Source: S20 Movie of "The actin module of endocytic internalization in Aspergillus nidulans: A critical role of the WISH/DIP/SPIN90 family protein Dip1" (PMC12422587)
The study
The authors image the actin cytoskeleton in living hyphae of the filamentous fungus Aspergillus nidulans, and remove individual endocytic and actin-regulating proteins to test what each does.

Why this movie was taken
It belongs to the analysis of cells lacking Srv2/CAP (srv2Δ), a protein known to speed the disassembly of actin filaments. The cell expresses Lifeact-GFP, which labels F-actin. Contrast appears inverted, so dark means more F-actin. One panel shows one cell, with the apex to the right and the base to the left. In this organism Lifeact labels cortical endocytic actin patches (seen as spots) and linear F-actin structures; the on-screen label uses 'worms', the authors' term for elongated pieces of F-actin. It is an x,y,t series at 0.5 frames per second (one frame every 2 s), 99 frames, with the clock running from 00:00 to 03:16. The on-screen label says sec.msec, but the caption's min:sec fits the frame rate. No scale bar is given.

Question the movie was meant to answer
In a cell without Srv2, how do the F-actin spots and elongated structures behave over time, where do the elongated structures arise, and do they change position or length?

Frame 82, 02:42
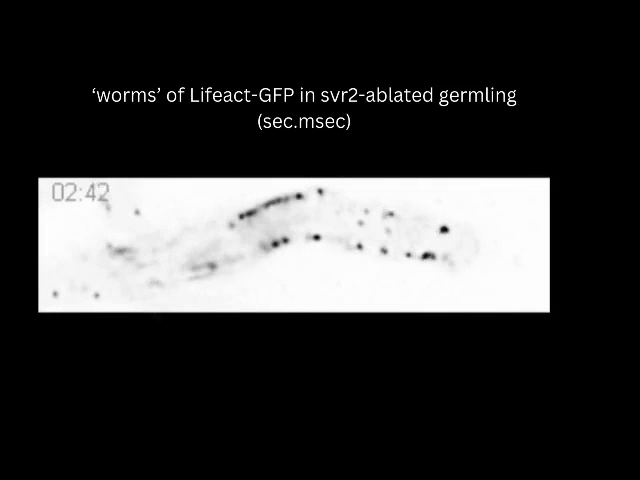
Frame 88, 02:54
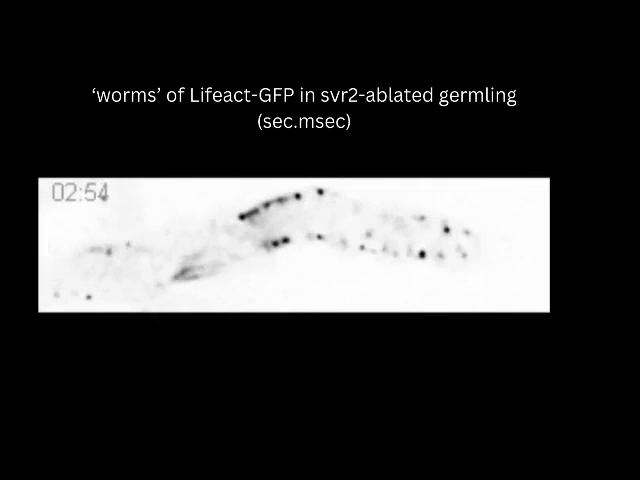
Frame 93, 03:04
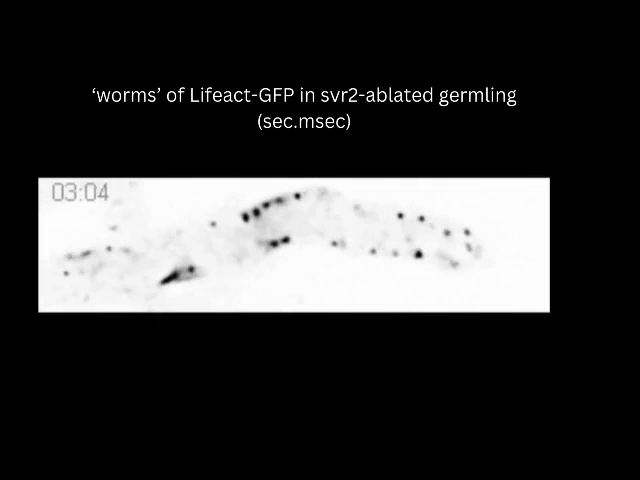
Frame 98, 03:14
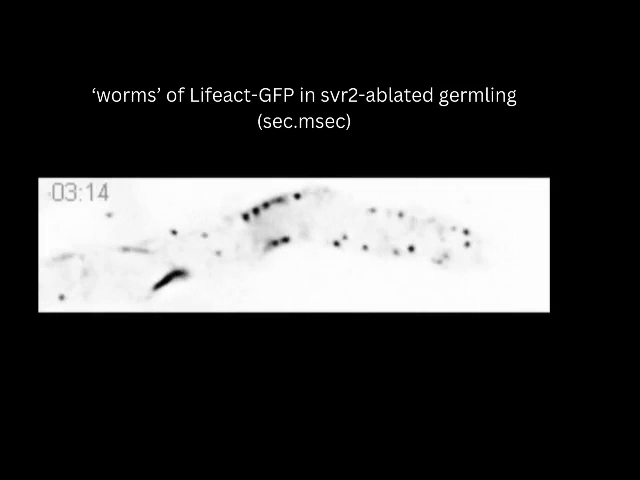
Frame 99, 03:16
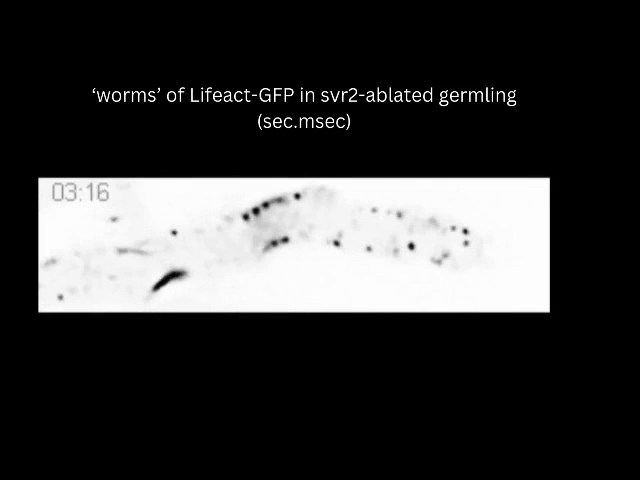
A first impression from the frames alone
A loose cable fan gathers from one end into a single thick worm. Seen: parallel Lifeact streaks converge at their baseward end by 02:54. That end becomes strongly labelled by 02:58 with a brush trailing apexward. By 03:10-03:16 the brush has been drawn into one smooth bent rod. Inference: crosslinker-driven zippering starting at one end, so a worm may be an end product of cable bundling and not always an outgrowth of an endocytic patch. The earlier notes record that total signal rose by about half up to 02:58, so polymerisation or entry into focus must also contribute. Established: bundling can change how well filaments resist severing, which could make bundling and slow disassembly reinforce each other without Srv2.

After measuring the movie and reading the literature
Loose actin strands appear to gather into one worm
In a mould cell lacking the actin-disassembly factor Srv2, a loose brush of actin strands narrows from its rear end into one thick moving rod over about 25 seconds, and one similar event appears in another movie of the same mutant, but a strand sheet turning edge-on has not been ruled out.

No movie here can prove the claim: it needs depth stacks, bleaching of the brush, a tagged crosslinker and a wild-type count, and none is available. What can be said rests on two events, one each in two of three srv2 deletion movies.

Actin 'worms' are bright pieces of F-actin that travel along Aspergillus hyphae, usually away from the tip. The authors derive them from patches and from fragmentation of longer cables. The first reader saw one form as a loose fan tightening into a rod.

The event is there. At frames 84-86 the fan is a few faint strands; by frame 99 it is one bent rod. Strong signal is nearly absent for 23 frames, appears within one 2 s step at frame 89, then grows unevenly while dimmer signal falls by about half. The strands narrow from the baseward end first. After frame 89 total length is 39-45 pixels as the structure slides baseward, and the apexward edge of the bright part hardly moves. This looks more like compaction of a sliding structure than a rod growing from one end.

The stated rise in total signal by 'about half' appears with a tight region but ranges from none to 82% with other regions and backgrounds, and the rod saturates. Polymerisation or entry into focus is possible, not required.

S21, at 5 frames per second, shows a similar sequence within about ten seconds. Its total signal is flat if measured from frame 156 but rises if measured from frame 153. Its rod later splays at the leading end, so the compact state does not last. This is the event printed in Fig 9E, where the legend describes two parallel filaments propelled from the tail. The pictures are in the paper; in the passages read, the compaction is not described. S19 and the two wild-type movies gave no clear case, and none is a fair test of absence.

The cause is untested. Crosslinking, a motor pulling the front, or confinement would look alike. A ribbon turning edge-on is the strongest rival: the onset was quick, and in S21 a bright strand turned into a dim fan within a second. Neighbouring patches stayed equally sharp, which argues against stage drift but not local tilt. Whether Srv2 loss is needed, or whether bundling slows disassembly, is untested.

Condensing of actin cables is known in Neurospora septation. What remains new is a reading of how some worms in this mutant are built, of moderate interest.

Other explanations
1. A ribbon or fan turning edge-on, or a formed worm tilting into focus (about 0.28). For: 2 s onset; single plane by caption; S20 total may rise 0-82%; in S21 a bright curved strand becomes a dim fan within about 0.8 s (f148-152); S21's rod later opens into branches; edge-on rotation would also narrow the image and could conserve signal. Against: graded base-to-apex narrowing over about 20 s in S20 and the same order in S21. Not excluded.
2. New polymerisation at the baseward end with separate loss of the brush (about 0.10). For: bright length grows baseward, and some background choices give a large total rise. Against: roughly steady overall length after f89 while the tip advances. The first reader's 'must contribute' is not established.
3. Scaling or encoding artefact (<0.02): no frame-wide jump.
4. Passive towing or confinement versus active crosslinking: all are gathering and cannot be separated here.

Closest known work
Nearest opened: PMC12422587 (source) prints the same kind of event in Fig 9E/S21, read as two parallel filaments with a tail. What is left as new is only the reading that loose strands compact into the worm from its leading end.
PMC4011870 (opened, passages): Neurospora septal actomyosin tangle. Same: hyphal cables condense and coalesce into a compact structure. Differs: septation, contains myosin and tropomyosin, ends as a ring, takes minutes.
PMC4860496 (opened, passages): A. nidulans tropomyosin-labelled cables; returned passages do not describe fan-to-rod gathering.
Abstract openings only, not opened: PMC7098657 (Magnaporthe fimbrin and hyphal actin bundles), PMC3426786 (plant actin bundling review), PMC4364982 (actin bundles in compartments), PMC7543520 (CAP review), PMC13286373 (CAP2 loss in lens). Zippering of actin into bundles is general established knowledge; no paper opened here tests it in hyphae.

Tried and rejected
- Firm increase in total F-actin: undetermined (S20 ratio 1.00-1.82; S21 depends on start frame and background).
- Stage focus jump or splice at onset: not seen.
- A second case in S20: the first worm is already a compact bar at frame 1 and leaves the fan as one, so its birth is not recorded.
- S19: worms cross, branch and meet, no clear fan-to-rod event (a check cropped off the panel top).
- S12 wild type: thick cable with a frayed baseward end, the opposite arrangement.
- S9 wild type: parallel cables, too small to resolve. S29: small panels, sampled frames only.
- S20 speed in um/s: no scale bar, not claimed.

